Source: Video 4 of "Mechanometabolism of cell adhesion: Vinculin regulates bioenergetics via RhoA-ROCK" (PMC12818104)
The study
The authors use MDA-MB-231 cells, a highly metastatic human breast adenocarcinoma line, to study how vinculin, a focal adhesion protein that links the actin cytoskeleton to sites of attachment to the extracellular matrix, relates to cell energetics, shape and migration. Vinculin was knocked out with CRISPR/Cas9, and knockout cells are compared with the parental line.

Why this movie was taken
It is an example from the 3D migration experiments. It shows a vinculin-knockout cell embedded in a 1.5 mg/ml rat tail type I collagen gel; a companion movie shows a parental cell in the same kind of gel. Single panel, phase contrast, greyscale, with no fluorescent marker. Cells were left overnight in the gel before imaging at 37°C and 5% CO2 with a 10×/0.3 NA objective on an inverted microscope. Frames are 10 min apart; 37 frames span about 6 h. No clock is printed. The white bar at lower right is 20 µm.

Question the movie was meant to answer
How does a cell without vinculin move, and what shape does it take, inside a 3D collagen matrix over several hours?

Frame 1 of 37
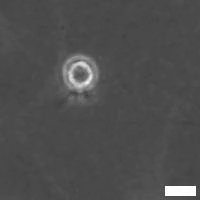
A single breast cancer cell without vinculin sits in a mesh of collagen I fibrils, which serves as both foothold and obstacle. MDA-MB-231 cells in such gels can elongate: actin polymerisation pushes protrusions along fibrils, integrins grip the collagen, and actomyosin pulls the body forward, with proteases or squeezing getting the nucleus through the pores. Yet the same cells with vinculin also stay mostly round in collagen gels with thin, soft fibres (PMC6853323). Vinculin binds talin and actin, reinforcing the grip under load. Without it, integrins and talin can still connect to actin, but the linkage should bear less force, so the movie asks whether the cell can still polarise and travel, or must rely on a rounder, weakly adhesive mode driven by cortical contractility.

At the start the cell is rounded, about 16-20 µm across, with no elongated axis even after a night in the gel. That suggests cortical tension is outweighing adhesion-supported spreading, but soft collagen or entry into mitosis would also round a cell, and one frame cannot separate these. The rounding is not quite complete: faint, uneven material extends roughly 10 µm from one side, possibly a thin protrusion or blebs, or collagen the cell has disturbed. The bright rings are partly phase halo around a thick, perhaps slightly defocused body, so they do not mark the nucleus or cortex.

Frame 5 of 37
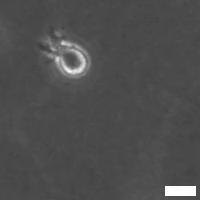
The cell without vinculin gives up the protrusion on its original side and builds a fingered front about 130° around its edge, after a brief contest with a smaller protrusion. The faint material shrinks to a single strand by 10 min and is gone by 20 min, so it was probably a retracting protrusion or tail. A faint lobe bulges from one flank at 20 min. By 30 min a small dark foot stands there, nearly opposite a ruffled protrusion, and the body is drawn oval between them, as expected if both grip collagen and actomyosin pulls between them. By 40 min the foot is gone and the ruffled side has split into irregular fingers reaching about 10-13 µm into the collagen, probably driven by branched actin polymerisation.

The body drifts about 3-4 µm away from the lost protrusion in the first 20 min, barely moves while both sides hold, then advances 6-7 µm toward the fingers once the foot has let go. Traction by the fingers, recoil after the foot's release or pushing from the rear could each contribute. The cell can therefore protrude and move without vinculin, yet its body stays compact. This activity makes mitotic rounding less likely.

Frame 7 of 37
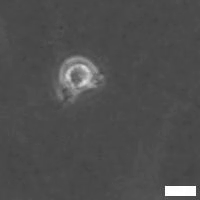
The vinculin-knockout cell abandons its finger-bearing front and reverses. By 50 min the fingers have gone and the body, nearly round again, has shifted about 5 µm away from them, with only a faint irregular fringe on its new leading side. By 60 min it has moved another 6 µm or so and put out two protrusions there, roughly 100-110° apart, joined by a smooth inward-curving edge. An edge like this often forms where contractile cortex is stretched between two attachment points, so the cell probably grips collagen at both sites.

Retraction within 10 min means the earlier fingers made at most brief attachments. Weak coupling of actin to integrins without vinculin would fit such short-lived fronts, but the parental cell in the companion movie also withdraws protrusions and changes direction, so the behaviour is not peculiar to the knockout. Because the body shifts before sizeable new protrusions appear, rear contraction or recoil probably contributes to this movement.

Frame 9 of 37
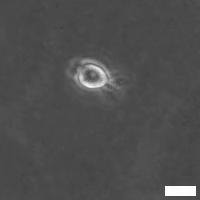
The vinculin-knockout cell settles the contest between its two protrusions: it withdraws one and moves toward the other. By 70 min the losing protrusion is gone and the body has become a teardrop tapering to the surviving site, which stays within about 1-2 µm of its 60 min position while the body centre shifts less than 2 µm. Over the next 10 min the body advances about 7 µm, its leading edge passing that site, and a fan of fine fingers spreads roughly 10 µm ahead.

A nearly stationary tip, then body advance, suggests that integrins held the collagen there while actomyosin pulled. Some fronts can therefore bear load without vinculin, perhaps through talin's direct link to actin, which tempers my emphasis on short-lived fronts.

The body is now slightly oval. Faint irregular material has appeared at the previously smooth rear, so it is probably a new competing protrusion or contractility-driven blebs rather than an old tail; phase contrast cannot distinguish these.

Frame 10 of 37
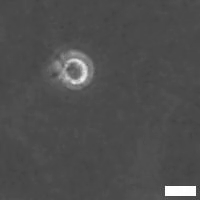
The vinculin-knockout cell reverses again. The faint material at its rear at 80 min was probably a competing protrusion, because that side now leads. By 90 min the fan of fingers is gone, and the body has moved about 12 µm the other way, its largest step so far, into the space that material occupied. Fresh protrusions, including a blunt lobe, reach about 8-10 µm further into the collagen.

The trailing edge is smooth and the body round again, with no tail left behind, so the old front let go completely within 10 min. Loss of its grip under actomyosin tension would let the cell recoil toward the other side, while new attachments there could also pull; 10 min sampling hides the order. The grip that steered the cell from 60 to 80 min was therefore probably real but temporary. The blunt lobe could be a bleb or a pseudopod. The wider halo suggests the cell also shifted in depth, so true displacement may be larger.

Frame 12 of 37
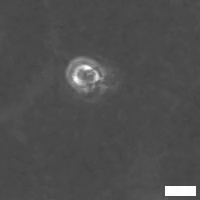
The vinculin-knockout cell reverses a third time, and here the order of events is visible: it builds a new front before giving up the old one. At 100 min the earlier side is still extending, with a dark process now reaching about 15 µm into the collagen, yet two small lobes have emerged nearly opposite. The body has moved only about 1 µm and become oval roughly along the line between the two sides, as expected if both grip collagen and actomyosin pulls between them. By 110 min the old side has withdrawn, leaving a smooth rear, and the body has moved 7-8 µm toward the new side, where irregular fingers probe the gel.

This supports a tug-of-war between transient fronts, with release of one probably letting the body move toward the other; recoil and active pulling still cannot be separated. It also shows that body movement need not precede new protrusions, as it seemed to at 50-60 min. The cell retraces part of its last step, so activity yields little net travel.

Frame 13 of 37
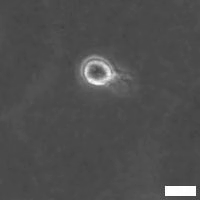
The vinculin-knockout cell keeps its new front instead of reversing, and narrows it to one sector. At 110 min fingers fringed two adjoining parts of its edge; by 120 min one group has withdrawn, leaving that border smooth, while the body has moved about 8 µm toward the other. There the cell tapers into a thin, irregular protrusion reaching about 13 µm into the collagen, beside a fainter, broader fan.

The body draws to a point at the protrusion's base, as expected if integrins grip fibrils further out and actomyosin pulls, though rear contraction could also push it along. Losing the other fingers may have removed a competing pull. Without vinculin, then, a front can persist long enough to support another full step.

The faint fan could be a thin lamella or collagen strained by traction; phase contrast cannot tell. The body remains round and tailless, so cortical tension probably still dominates its shape.

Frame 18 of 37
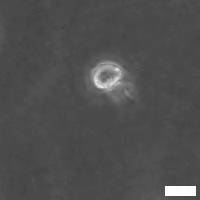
The vinculin-knockout cell now keeps its active front on one half of its surface, but gains little ground. The thin protrusion from 120 min is largely gone by 130 min, after only about 3 µm of body advance, so the narrowing I described was temporary. Fingers then form around the adjoining edge, reaching about a quarter turn away by 140 min as the body slips back 2-3 µm. At 150-160 min, a small lobe and short fingers appear between the two positions while the body almost stalls.

By 170 min a veil and fingers reach about 12-14 µm into the collagen. The body advances 3-4 µm, becoming oval, with its flattened edge facing them. A broad front with several contacts could spread traction along that edge, though uneven cortical contraction could also flatten it.

The cell nets only about 7 µm in 50 min. Protrusion without vinculin is therefore vigorous, and some polarity persists; probably, unstable grip or resistant collagen limits the movement. The fan's disappearance and remodelling favour a cell protrusion over static strained collagen.

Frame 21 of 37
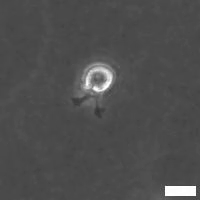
The vinculin-knockout cell does not use its broad front to travel. It builds a new front beside it and lets the old one go. At 180 min a wide veil spreads on the adjoining side while a shortened spike remains at the old site, and the body barely moves. By 190 min the old front has withdrawn, the body is round again and a branched protrusion enters the collagen. By 200 min the cell has two slender processes about 45-50° apart, reaching roughly 12-16 µm beyond the body and flaring at their tips.

Their dark contrast suggests thin, in-focus extensions. The flared ends are probably actin-rich fans probing or gripping fibrils, joined to the body by narrowed stalks. The small lobe near their base could be a bleb or pseudopod.

The body moves only about 5 µm, mostly after 180 min and away from the lost front. Reaching far without vinculin thus does not yet bring matching body movement or elongation, which would fit weak force transmission or a resistant matrix.

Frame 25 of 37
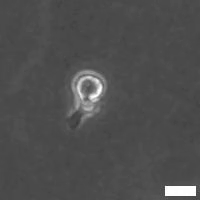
The vinculin-knockout cell stretches into a spindle for the first time, then rounds up when one end lets go. By 210 min its two slender processes have collapsed: the body has moved about 3-4 µm toward one, where faint, mottled material remains, and a dark speck is left close to where the other's tip was. The speck could be a fragment or fine strand still stuck to collagen, or disturbed fibrils. By 220 min the body has moved about 5 µm the opposite way and tapers into an irregular, possibly blebbing protrusion, while a small foot remains on the old side. By 230 min both ends have extended, spanning about 45-50 µm tip to tip, with the body drawn oval between them and moving only 2-3 µm.

That shape suggests grips at both poles balancing actomyosin tension. By 240 min one pole has withdrawn and the body has moved about 10 µm toward the other, where a broad foot and bleb-like lobes extend. Recoil probably contributes.

Elongation is therefore possible without vinculin, so my stress on dominant cortical tension needs qualifying: here the spindle lasts only while both ends hold, perhaps because their grip is weak.

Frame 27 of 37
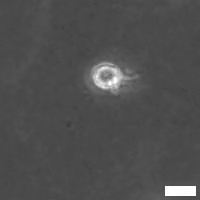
The vinculin-knockout cell abandons its broad foot and turns to a new front, again passing through a two-ended state. By 250 min the foot has shortened from about 20 to 7 µm beyond the body, while a ruffled protrusion has opened 110-120° around the edge. The nearly straight border between them suggests contractile cortex held between two grips, and the body moves only about 4 µm. By 260 min the foot is gone, and the body, round again and smooth-backed, has moved about 10 µm toward the new side. There a thin process reaches about 11 µm into the collagen, beside a small lobe and a hazy fan.

Slow movement while both sides hold, then a large step once one lets go, strengthens the tug-of-war reading. A dark speck remains where the old foot had reached, and by 260 min it has moved about 2 µm further from the cell. It may be a fragment torn off at a firm attachment, carried outward as collagen the foot had pulled inward relaxes; in that case this grip bore real load and did not simply slip. Debris or altered collagen would look alike.

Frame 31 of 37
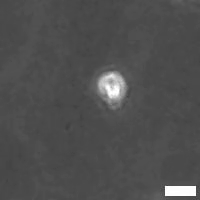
The vinculin-knockout cell alternates between two fronts about a quarter turn apart, then advances slowly on the side of a blunt lobe. By 270 min its thin process has withdrawn, and a faint veil extends from a flattened border where the small lobe had been. The original side regrows ragged fingers by 280 min, reaching about 10 µm, but loses them by 290 min. A blunt lobe then appears on the other side, with slight activity opposite, and a lobe leads there at 300 min.

Through this switching the body shifts only about 2-3 µm by 280 min, 1-3 µm more by 290 min and about 4-5 µm by 300 min, without the large step seen when earlier grips let go. Perhaps these brief fronts never built enough tension to recoil. From 270 min the body's dark centre turns bright, so it has probably moved in depth or thickened, and some travel may go unseen.

The speck left by the old foot moves another 2 µm or so outward by 290 min, then stays put, which fits collagen coming to rest after release. The lobe could be a bleb or lobopodium filled by cortical contraction, or an actin-driven extension. Blebs grow within tens of seconds (PMC9337749), so the lobes at 290 and 300 min need not be the same one. The cell remains compact.

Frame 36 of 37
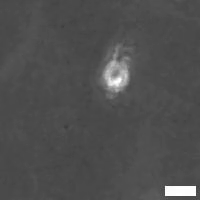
The vinculin-knockout cell goes through a bleb-like phase with almost no travel, then returns to fingers and moves. The leading lobe shrinks by 310 min while a smooth sphere about 6 µm across bulges from roughly the opposite side. The sphere is gone by 320 min, and two rounded lobes reach about 8-9 µm from the first side at 330 min. They are probably blebs, formed where cortical pressure pushes out weakly attached membrane, though ruffles or pseudopods could look similar. In a companion fluorescence movie a knockout cell inflates actin-rimmed blebs within 5-10 s, so many more may come and go between these frames. The body shifts back and forth by 1-3 µm and nets only about 2 µm from 300 to 330 min, so the lobes bring little travel here.

By 340 min they have given way to ragged fingers opposite and finer ones at the side. Then the side fingers vanish and the body moves about 9 µm into the space the opposite fingers held, with new processes reaching some 11 µm beyond it and a small lobe behind. Fingers gripping collagen could pull the body there, with rear contraction or release of the side fingers helping; no frame catches the step itself.

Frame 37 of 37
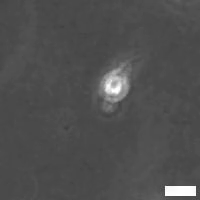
The vinculin-knockout cell ends with another reversal, moving about 7 µm away from its finger-bearing front and toward the side of the small lobe behind it. The fingers are replaced by one tapering process, about 16 µm long and angled to the side. It could be a remnant still gripping collagen and drawn out as a tail, or a new extension. A lobe about 8-9 µm wide, with a narrowed neck, now protrudes from the leading side, either the earlier one enlarged or a new one. Its shape suggests a bleb inflated by cortical pressure, although a pseudopod could look similar.

So the cell can move toward a rounded lobe as well as toward fingers, perhaps pushed by contraction or released as the fingers let go. A change in depth may also affect the apparent step.

Over six hours, this cell protrudes vigorously and elongates only briefly, mostly staying compact as fronts compete and reverse. Unstable grip without vinculin is a plausible cause, and stronger cortical contractility another, but one cell cannot establish either.

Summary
An MDA-MB-231 cell probably moves through collagen I by extending actin-driven protrusions, gripping fibrils through integrins and pulling with actomyosin. Vinculin normally reinforces that grip. This knockout cell protrudes almost continuously, but its fronts compete and rarely last. Rounded at the start, it is briefly two-ended at 30 min, advances behind a fingered front by 40 min, abandons it by 50 min and reverses again at 90 and 110 min. From about 110 to 170 min it keeps activity mainly on one side, yet gains little ground after 120 min. Slender processes reach 12-16 µm out at 200 min, then collapse. At 230 min the cell stretches into a 45-50 µm spindle, until one end lets go and the body moves about 10 µm toward the other. A similar release follows at 260 min. Rounded, probably bleb-like lobes appear at 290-330 min with little travel, fingers return at 340 min, the body steps about 9 µm by 350 min, and a last reversal comes at 360 min. Unstable grip would explain this behaviour. So might raised contractility: vinculin-depleted MCF-7 cells in 3D become rounder and bleb more, with more active myosin light chain (PMC5344302). Neither adhesion nor force was measured here.

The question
The movie answers this partly. For this cell the description is clear: it stays mostly compact and round, with changing fingers, fans and lobes (frames 1, 18, 27), and elongates clearly only once (frame 24). It moves in short steps with repeated reversals (frames 7, 10, 12, 37). The body ends about 24 µm from its start after a path of roughly 150 µm, so motility is active but directional persistence is low.

The parental cell in the companion movie also rounds up, withdraws protrusions and changes direction, so none of these is unique to vinculin loss. It does differ in degree: it sends out longer, darker processes, is elongated in about half the frames against a quarter here, and strays about 50 µm from its start against about 27 µm. With one cell each, that shows a contrast, not a cause; many cells and rescue are needed, and movement in depth is not measured.

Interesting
1. The largest steps (90, 240 and 260 min) coincide with loss of an opposing front, and smaller ones at 40 and 110 min follow the same pattern. Stored tension may move the cell by recoil as much as by forward pulling. I am moderately confident, but 10 min sampling hides the order. Faster imaging with beads in the collagen, plus laser cutting of one protrusion, would test it.

2. Rounded lobes and ragged fingers alternate, and the cell moved toward a lobe at 360 min. It may switch between pressure-driven and actin-driven fronts. A companion fluorescence movie shows that knockout cells can form actin-rimmed blebs within 5-10 s, far too fast to follow here. My confidence is low to moderate, because phase contrast cannot identify blebs. Seconds-scale imaging of actin and membrane in the gel, with Arp2/3 or myosin II inhibition, would separate them.

3. A dark speck appears at the withdrawing foot's site at 250 min, is absent before, moves about 4 µm outward by 290 min and then stays to the end. It could be membrane torn off at a firm attachment, riding on collagen that relaxes once the pull is gone, which would mean that some grips bear substantial load without vinculin. A fainter speck near a collapsed process at 210-220 min may be similar. My confidence is low; debris or altered collagen is possible. A membrane label with collagen reflection imaging would tell.

